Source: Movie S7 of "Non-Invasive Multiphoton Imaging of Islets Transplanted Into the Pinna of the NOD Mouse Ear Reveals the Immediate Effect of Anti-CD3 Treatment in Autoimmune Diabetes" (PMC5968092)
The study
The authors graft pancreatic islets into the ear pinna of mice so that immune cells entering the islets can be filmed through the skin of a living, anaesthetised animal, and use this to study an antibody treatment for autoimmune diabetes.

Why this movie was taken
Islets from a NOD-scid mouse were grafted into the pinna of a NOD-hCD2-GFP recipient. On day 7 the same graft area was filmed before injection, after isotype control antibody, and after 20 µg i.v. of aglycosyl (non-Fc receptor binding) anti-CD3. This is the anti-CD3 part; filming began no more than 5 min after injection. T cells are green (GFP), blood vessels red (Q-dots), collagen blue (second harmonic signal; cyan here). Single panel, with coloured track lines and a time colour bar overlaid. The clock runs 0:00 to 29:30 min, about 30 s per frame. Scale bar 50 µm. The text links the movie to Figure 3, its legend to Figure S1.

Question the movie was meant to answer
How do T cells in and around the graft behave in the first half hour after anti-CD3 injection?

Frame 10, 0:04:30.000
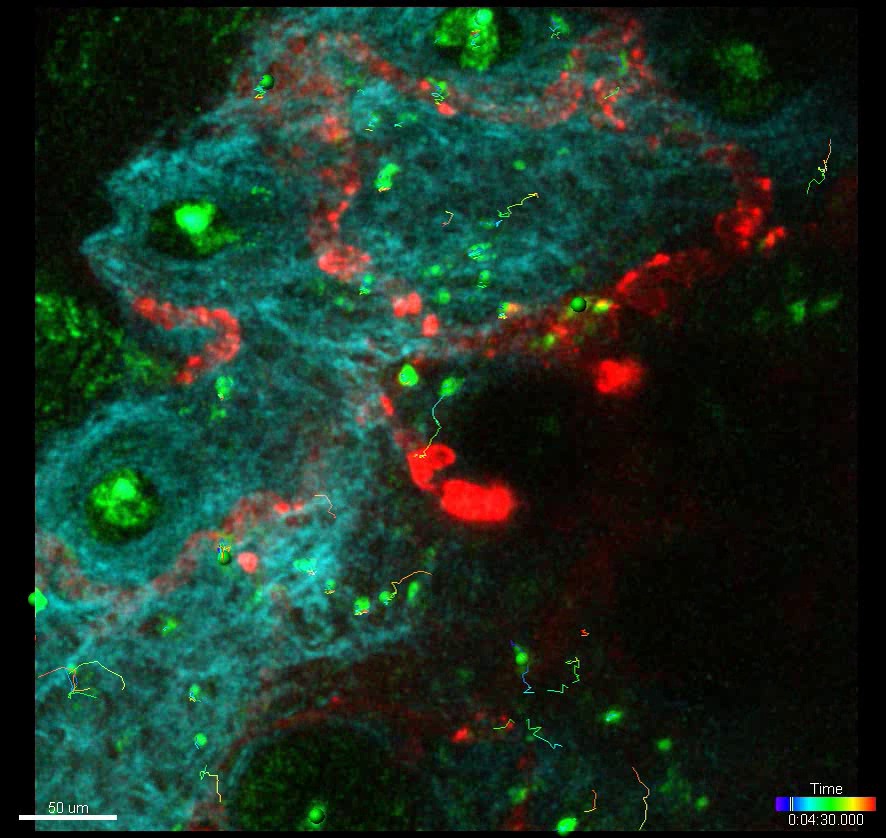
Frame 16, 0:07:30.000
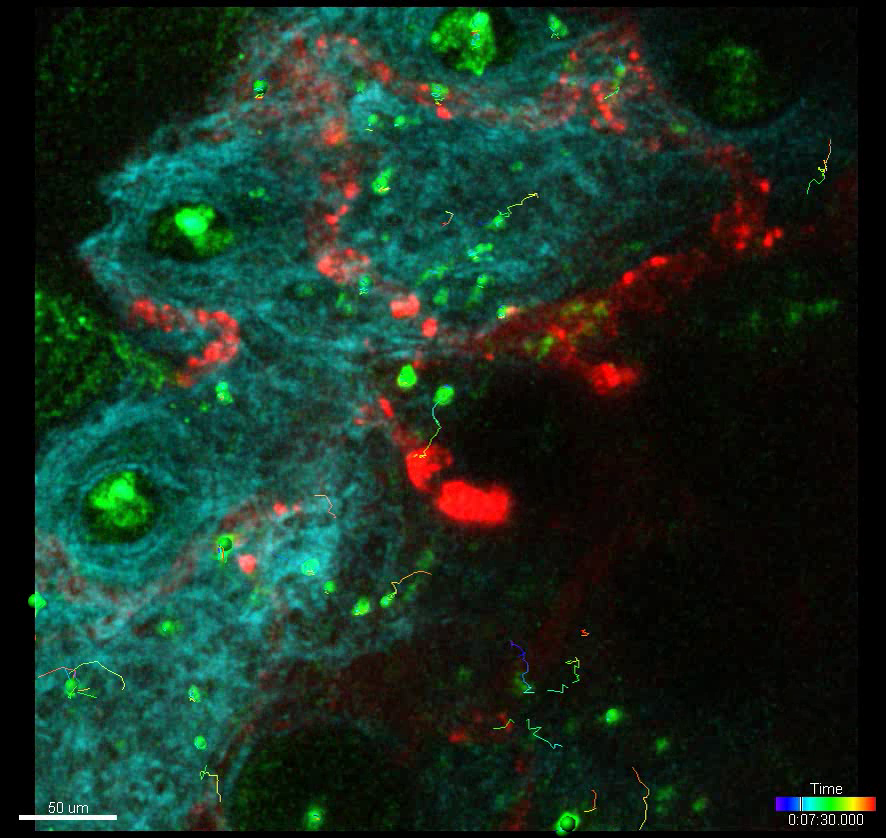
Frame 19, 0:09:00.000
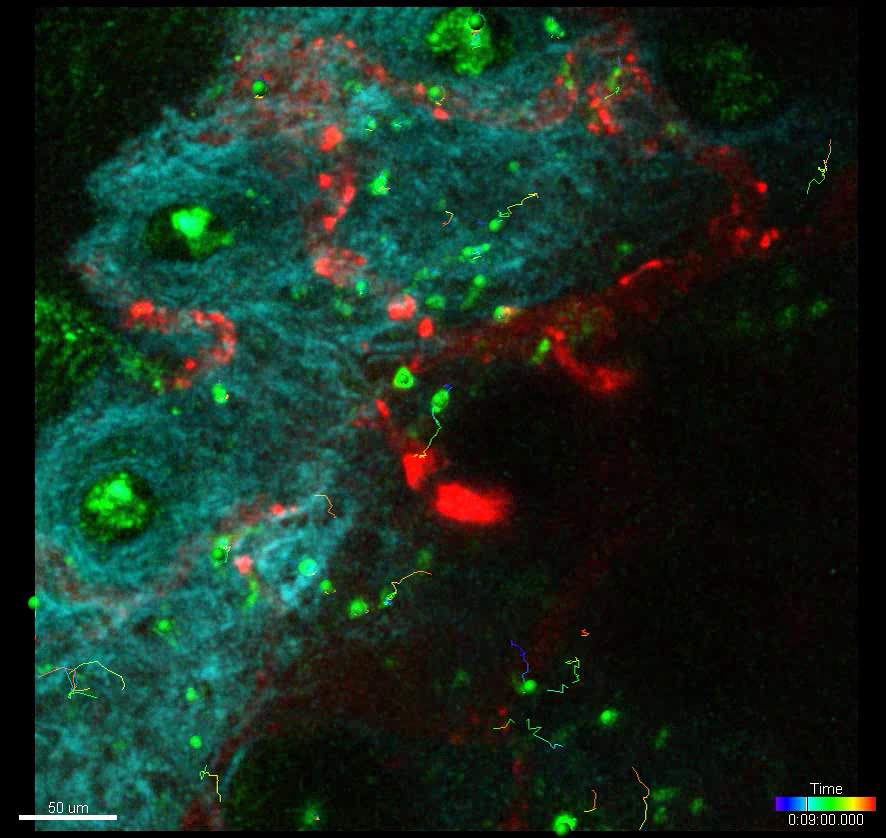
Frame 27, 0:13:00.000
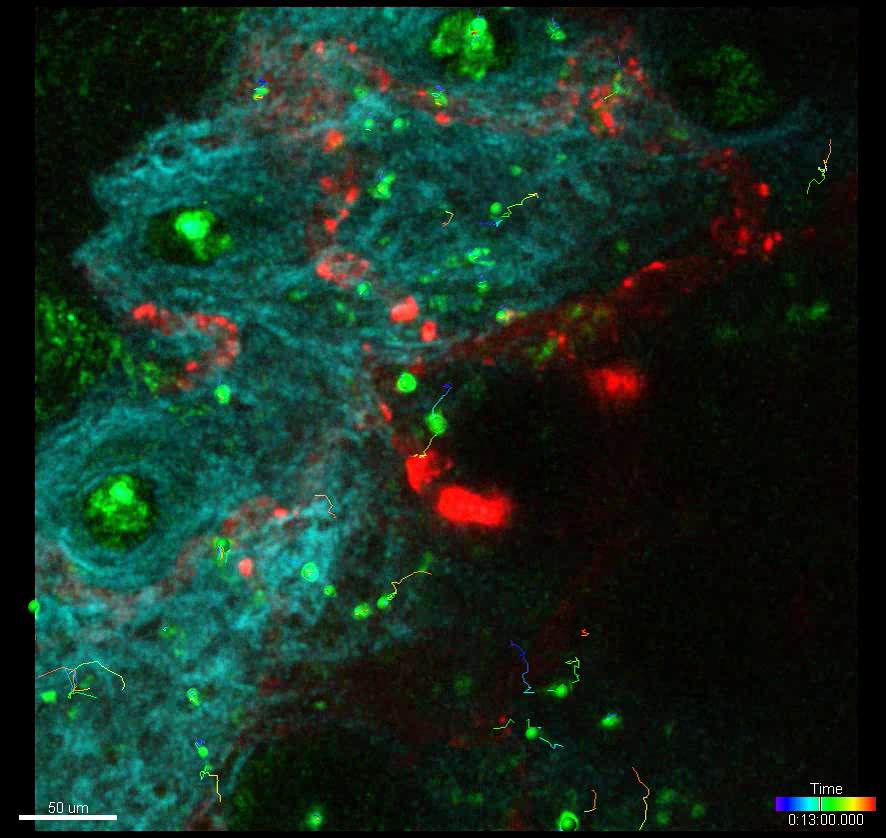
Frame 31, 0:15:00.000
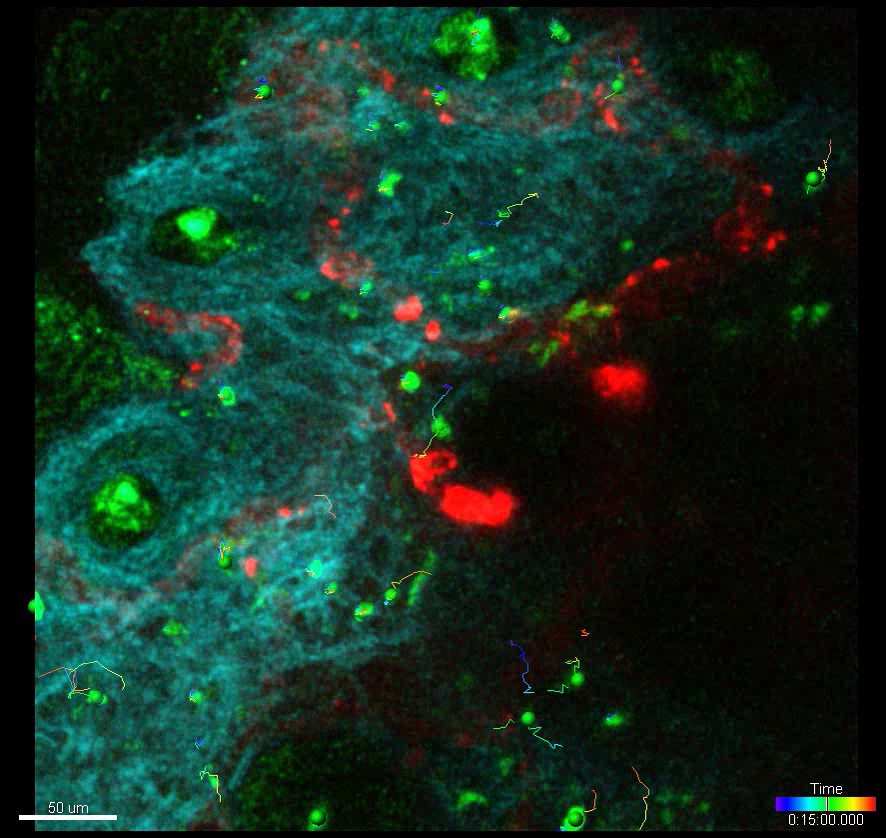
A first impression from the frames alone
A Q-dot patch forms at the vessel junction and persists while nearby vessels fade. Seen: through frame 6 the junction holds two small Q-dot spots. At frame 9 a second lobe appears beside the upper spot. By frame 16 the lobes have become one larger, bright patch, which remains to frame 60. Dermal vessels nearby dim and break into dots over the same period. The patch is present at both extremes of the roughly ten-minute tissue rocking (frames 21-24 and 38-44 against 33-36 and 48-54), so focus alone is a poor explanation. Inference: tracer is being retained locally, by stalled flow, a small platelet or leukocyte plug, or uptake by a vessel-associated cell. The patches farther down this vessel may have formed the same way. The earlier notes treat the patches as fixed and miss this onset.

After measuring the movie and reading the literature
Bright tracer clumps lodge at one ear vessel
At one small-vessel bend in one mouse ear, cell-sized clumps of vascular dye appear and stay put; the first forms under the control antibody, so the anti-CD3 drug is not needed, and what the clumps are is unknown.

Limits first: this is one vessel bend in one animal, from clipped projections. Raw z-stacks, flow and cell labels are unavailable, so what the patch is and whether it blocks the vessel are untested.

The observation holds. In S7 the junction starts with two bright Q-dot spots. A third lobe appears at frame 8 (3:30): red is 75-84 in 7 of 7 earlier frames, 203 at frame 8, and 241-254 in 52 of 52 frames from 9 to 60. It is roughly 8 micrometres across and red only, so not a GFP T cell. It merges with its neighbour while the lumen fades from 82 to 25.

Focus is the serious rival. The onset sits inside a slow focus drift, but the deep reference shows no step then, and the lobe stays bright in 23 of 23 later frames where that reference returns to its early level. The reference also fades, so the match is imperfect. The other persistent spots are less stable than the first reader implied: the lower one loses over half its area.

The two earlier spots form in the isotype movie S6. Spot 1 ramps over several minutes while two focus references stay level. Spot 2 shows at frame 20, just after a focus step, so its onset may be a depth effect. Clean onset is therefore 2 of 3. Two of three objects precede anti-CD3. Before injection (S5) none is at this site, although red patches appear elsewhere in S5 during depth changes, and another spot appears in S6. A whole-field scan ranks the S7 lobe first in its movie, but the scan also picks up focus changes and overlays.

Local tracer retention is supported; stalled plasma alone is not, because the patch becomes about three times brighter than the lumen. Downstream signal shows no drop at onset, so a plug is not shown. I favour lodging of Q-dot aggregates or loaded blood cells at the bend (about 55%), an inference. Macrophage uptake fits slow spot 1 better, and entry into depth remains possible (about 20% each).

The source paper uses Qtracker 655 to outline vessels; Figure 3 and Figure S1, both viewed, plot T-cell movement, and the passages read do not mention clumps. The nearest opened paper, PMC11615809, reports immobile quantum-dot clusters outlasting plasma signal in lung microvessels; ear-skin macrophages that take up circulating tracer are also known (PMC4961461). What is new is only the filmed timing at one ear site. Its main use is as a caution when vessel signal is read in long Q-dot films.

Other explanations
1) Focus or a labelled body entering the imaged depth, about 20%. For: spot 2 and another S6 spot (504,256) both show by frame 20, at the S6 focus step; S5 also has red patches appearing during depth changes, scores up to 150 against 157 here. Against: spot 1 and lobe 3 have no focus step, and lobe 3 stays in 23 of 23 later frames of matching proxy. Raw z-stacks needed. 2) Uptake by a sessile dermal perivascular macrophage, about 20%. For: precedent in mouse ear (PMC4961461); ramp of spot 1. Against: lobe 3 saturates within about a minute; no macrophage label. 3) Stalled plasma alone, under 3%: it cannot explain signal about 3x the lumen. A plug is possible, but the lumen to the right shows no step at onset (77, 73, 76, 75, 65, 80, frames 6-11), so occlusion is not shown. 4) Anti-CD3-specific effect, under 3%: 2 of 3 objects are present before anti-CD3. 5) T cell, overlay or display artefact, under 2%: red only, no track mark on the lobe. Laser or handling injury could cause lodging; not testable here.

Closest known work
Nearest, PMC11615809 (opened passages): immobile bright PEG-amine QD clusters appear in mouse lung microvessels soon after i.v. injection and stay 60 min while plasma QD signal declines. Same: QD clusters outlast plasma signal. Differs: lung, immediate and widespread; here, one ear-skin site with a filmed late onset, perhaps another QD coating. PMC4961461 (opened passages): mouse-ear dermal perivascular macrophages progressively take up i.v. dextran over hours and capture blood-borne nanoparticles. Same: organ, sessile bright vessel-associated bodies. Differs: slower, identified cells, other tracers. PMC2599752 (opened passages): high-dose i.v. QDs cause lung vascular thrombosis and enhance platelet aggregation in vitro. Differs: high dose, lung. PMC12675291 (skin capillary-associated macrophages): not opened, abstract only. What is left as new: only the timed appearance at one site in one animal.

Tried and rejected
Anti-CD3-specific onset: rejected; 2 of 3 objects exist before it. Focus as sole cause: disfavoured for spot 1 and lobe 3, not excluded for spot 2. T cell: rejected by colour. Plain stalled plasma: rejected on brightness. The lower patches forming the same way: unsupported; present in S5 and S6 frame 1. Vessels breaking into dots: many dots are there at frame 1 and alternate with focus. Step-up scan is not specific (33 hits in S5, 12 S6, 17 S7, 3 S8, 17 S9, 2 S2). I checked the top 6 in S5, S6, S7 by eye: in S7 only 1 of 6, this lobe, is a lasting new clump, the rest come and go with focus; in S6, 3 of 6 are lasting red spots (spots 1 and 2 and 504,256), the rest track spheres, lines or green cells; in S5, none is at this site, but (618,461) appears about frame 17 and remains, fainter, and (328,637) appears and dims. The strongest S9 hit looks like a capillary refilling. Remaining hits unchecked. Missing and not runnable here: raw z-stacks, unclipped intensity, flow, platelet, leukocyte and macrophage labels, a second vascular dye, replicate animals.

